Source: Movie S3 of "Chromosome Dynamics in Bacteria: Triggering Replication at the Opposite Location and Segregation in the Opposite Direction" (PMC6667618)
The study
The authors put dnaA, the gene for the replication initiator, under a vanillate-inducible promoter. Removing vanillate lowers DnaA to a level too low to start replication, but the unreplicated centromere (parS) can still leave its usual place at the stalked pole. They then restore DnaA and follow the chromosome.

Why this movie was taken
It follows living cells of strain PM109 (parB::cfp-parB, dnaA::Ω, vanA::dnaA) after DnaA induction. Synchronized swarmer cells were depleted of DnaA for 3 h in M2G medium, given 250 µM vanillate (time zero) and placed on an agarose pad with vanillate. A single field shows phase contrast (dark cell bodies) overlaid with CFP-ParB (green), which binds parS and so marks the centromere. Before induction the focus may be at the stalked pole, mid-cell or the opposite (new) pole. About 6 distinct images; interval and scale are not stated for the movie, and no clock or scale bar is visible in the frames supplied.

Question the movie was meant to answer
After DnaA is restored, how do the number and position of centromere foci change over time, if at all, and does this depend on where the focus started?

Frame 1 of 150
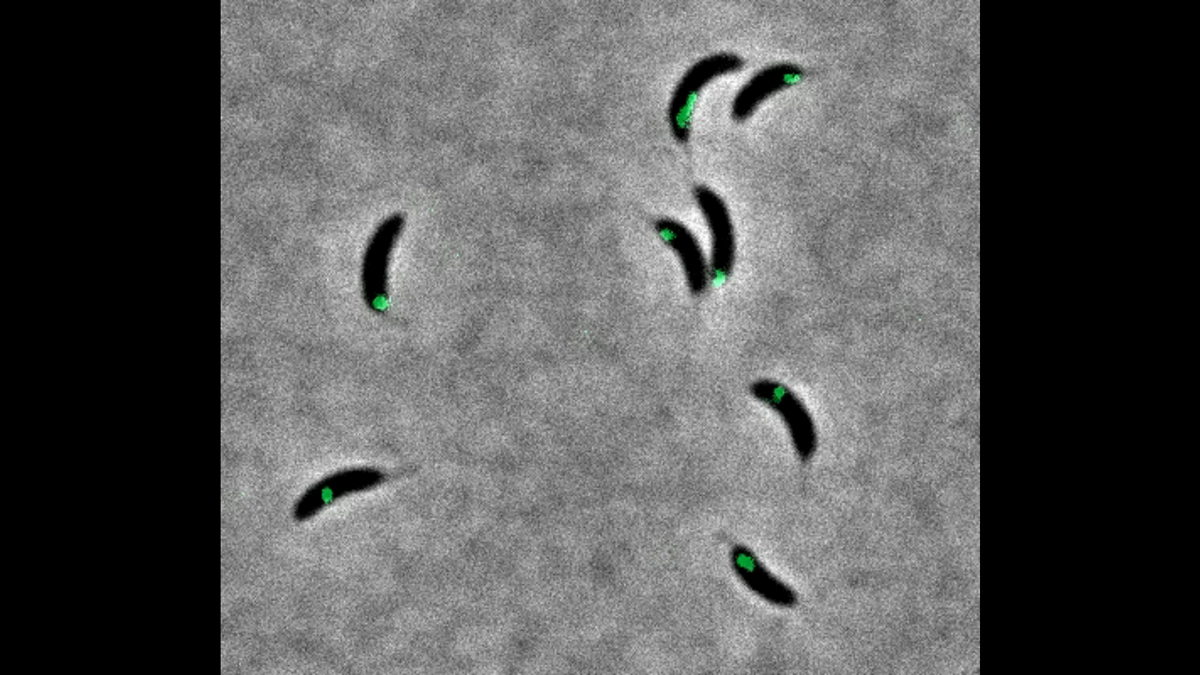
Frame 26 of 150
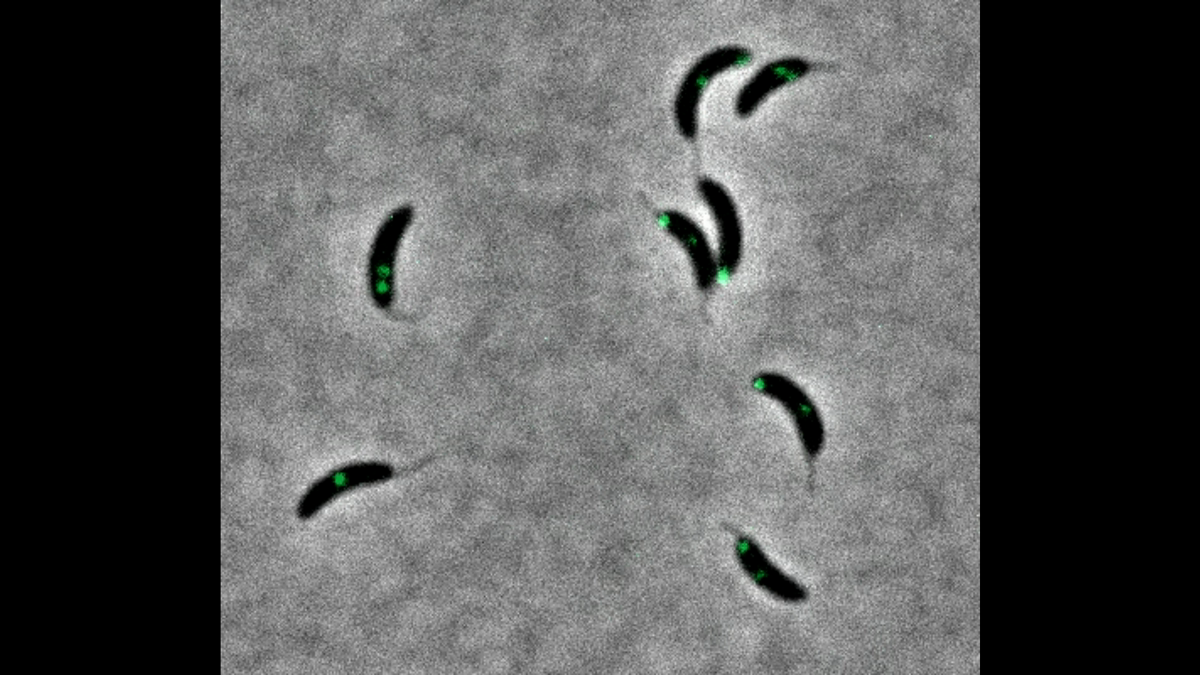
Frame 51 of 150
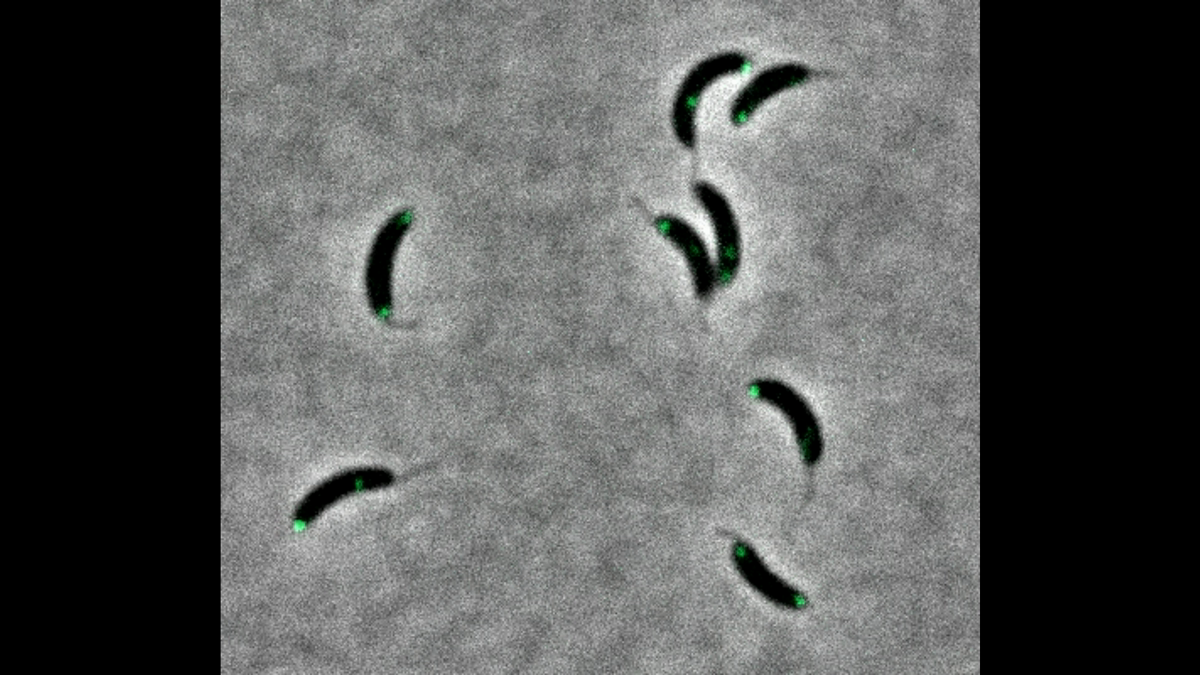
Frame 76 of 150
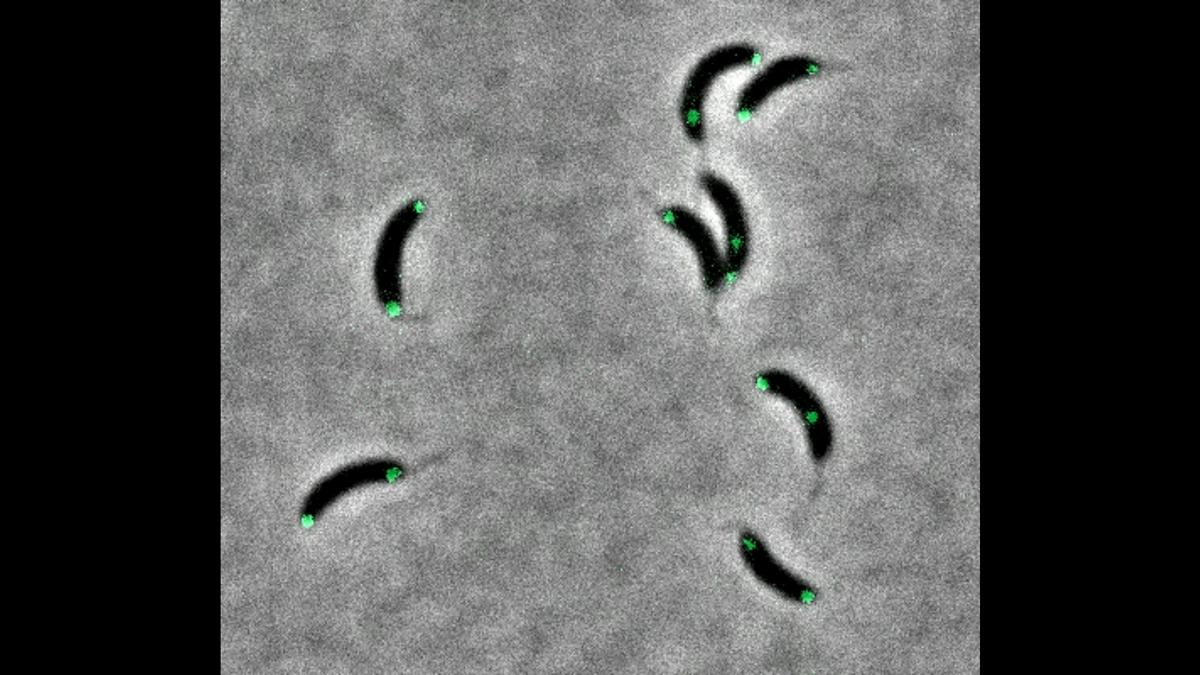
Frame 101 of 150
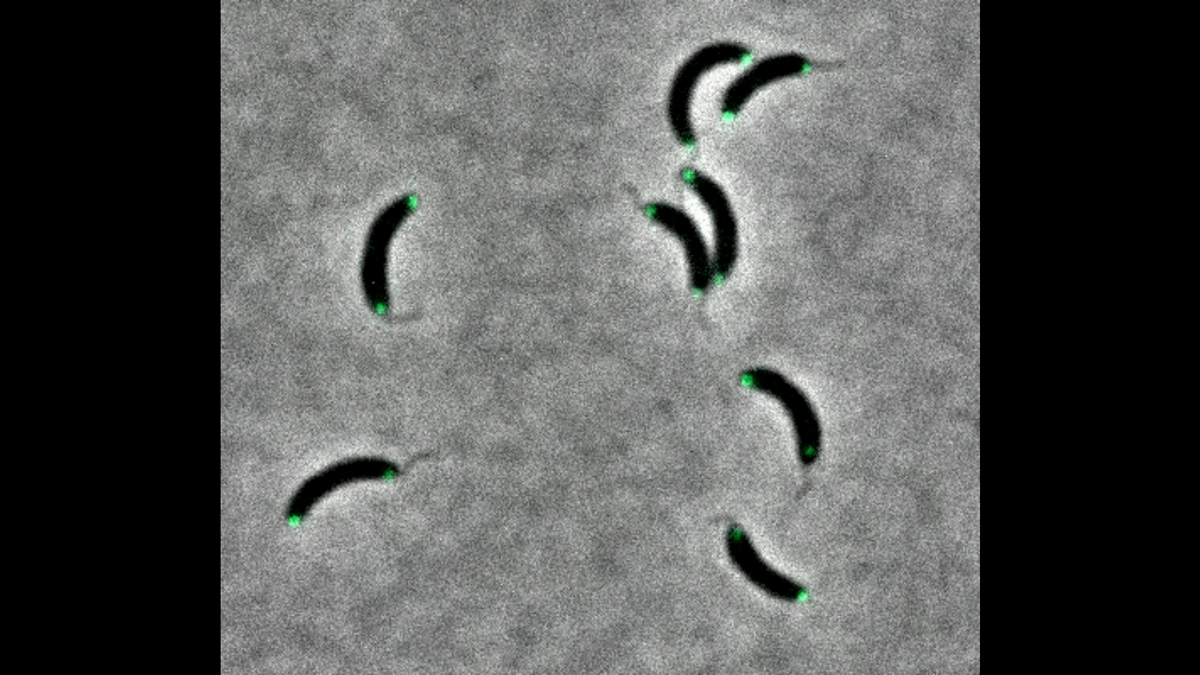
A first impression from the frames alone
Return to the stalked pole looks slower and more hesitant than travel to the new pole. Seen: in all three cells with a copy returning stalkward, the new pole is filled first (by frame 26 or 51) and the stalk-side copy arrives later, about frame 76 in one and frame 101 in two. Most stalk-side starters fill the new pole by frame 51, soon after two foci appear. Known: ParA moves parS and PopZ captures ParB at the poles. Inference: after DnaA depletion the two poles may not be equivalent, for example because the ParA gradient or the PopZ/TipN arrangement favours the new pole, so the stalked pole fills second. The background does not predict a directional rate difference. It is based on few cells and coarse sampling.

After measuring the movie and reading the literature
Copied centromeres may reach the stalked pole late
In three of three cells whose centromere had left its usual place, one copy reached the new end of the cell before the other reached the stalked end, but time from splitting to arrival overlapped with that of ordinary cells, so slower movement toward the stalk is not shown.

In Caulobacter the centromere normally sits at the stalked pole, and after replication one copy crosses to the new pole. Here some centromeres had wandered before replication was restored, so a copy had to travel toward the stalk. The first reader thought this return was slower.

The decisive test, single-cell transit times corrected for distance, cannot be run: the movie has six distinct images and no clock. The nearest test came out against the claim. From first splitting to filling the last pole, the three named cells took 1, 3 and 3 images. Three cells starting near the stalk took 1, 1 and 3, and the fourth 1 or 2. The slow one, the central-left cell, was not discussed by the reader.

The arrival order is real. In 3 of 3 named cells the new pole fills by the second or third image, and the stalked pole at the fourth, fifth and fifth. In the right cell the new pole was simply closer. The lower-left cell is a fairer case, splitting near the middle. The curved cell began in the stalk half, with its stalk assigned by elimination. None began at the new pole itself. The 'hesitation' is one backward step in one cell, resting on a faint streak.

In Movie S2, which tags the origin, 2 of 3 cells starting toward the new pole with a visible stalk are slow and one is fast; 2 of 2 stalk-side starters are fast.

The paper measured this in about 170 cells per replicate. Fig. 4B puts new-pole starters lowest, about 35% bipolar at 60 min against 59% for stalked-pole starters, but the text says these do not differ significantly. Fig. S3 shows new-pole starters split earlier. Reading both graphs together gives median lags of about 50 min from the new pole, 16 min from the stalked pole and 15 min from mid-cell. The paper does not state this lag. My values are by eye, and population medians are not single-cell lags. Fig. 4A's example cells run the other way.

The short mid-cell lag speaks against generally slow stalkward movement. Flipped ParA gradients and PopZ already at both poles speak against a stalked pole that cannot attract or catch the centromere. Slow release from the new pole is possible but untested.

Verdict: arrival order confirmed in three cells; slower return not shown. The timing by start position is already plotted in the source, the nearest paper opened. Only the onset-corrected lag is left, as a lead for imaging at one-minute intervals.

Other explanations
1. Small numbers and uneven sampling. For: three cells, six images; central-left is an equally slow outbound cell; Fig. 4A shows 30 min or less from the new pole against 45 min from the stalked pole. Against: same trend in Fig. 4B and 2 of 3 in Movie S2. 0.6.
2. Geometry. For: right cell; the paper uses distance to explain mid-cell speed. Against: lower-left and curved cells. 0.5 as part of the effect.
3. Longer cells. For: stalk-side 81-105 px against 97-112 px. Against: ranges overlap, and slow central-left was short (85 px). 0.2.
4. ParA/PopZ/TipN polarity favouring the new pole. For: background knowledge. Against: the ParA gradient flips with the centromere, and about 90% of cells with a focus at the new pole have PopZ at both poles. TipN untested. 0.2.
5. Overlay artefact behind the 'hesitation'. For: one weak streak. 0.4 for the backward step; does not affect arrival order.
Rivals are not exclusive.

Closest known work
Nearest, PMC6667618 (opened; the source): same strain and question; plots timing by start position and reports no significant difference. What is left as new is only the lag between splitting and two-pole occupancy obtained by reading Figs. S3 and 4B together.
PMC10120649 (opened, passages): release from the pole, slow movement, fast ParA-driven movement, capture by PopZ; cites the source for robust flipped polarity; no direction comparison in passages read.
PMC3178632 (opened, passages): modelling of ParA pulling; TipN places ParA at the new pole; no reverse-direction test in passages read.
PMC10127582 (not opened, abstract only): PodJ recruits PopZ to the new pole.

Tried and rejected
Speed per image: rejected, spacing unstated and probably unequal. Automatic masks merged the two central cells; stricter thresholds separated them at most images but failed at t4, so those positions were checked by eye. Stalk assignment failed for the central-right cell and is only by elimination for the curved cell. In Movie S2 touching cells also merged, so two cells' later positions are partly by eye. Movie S1 as a control: rejected, no replication. Formal test on movie cells: not done, too few.

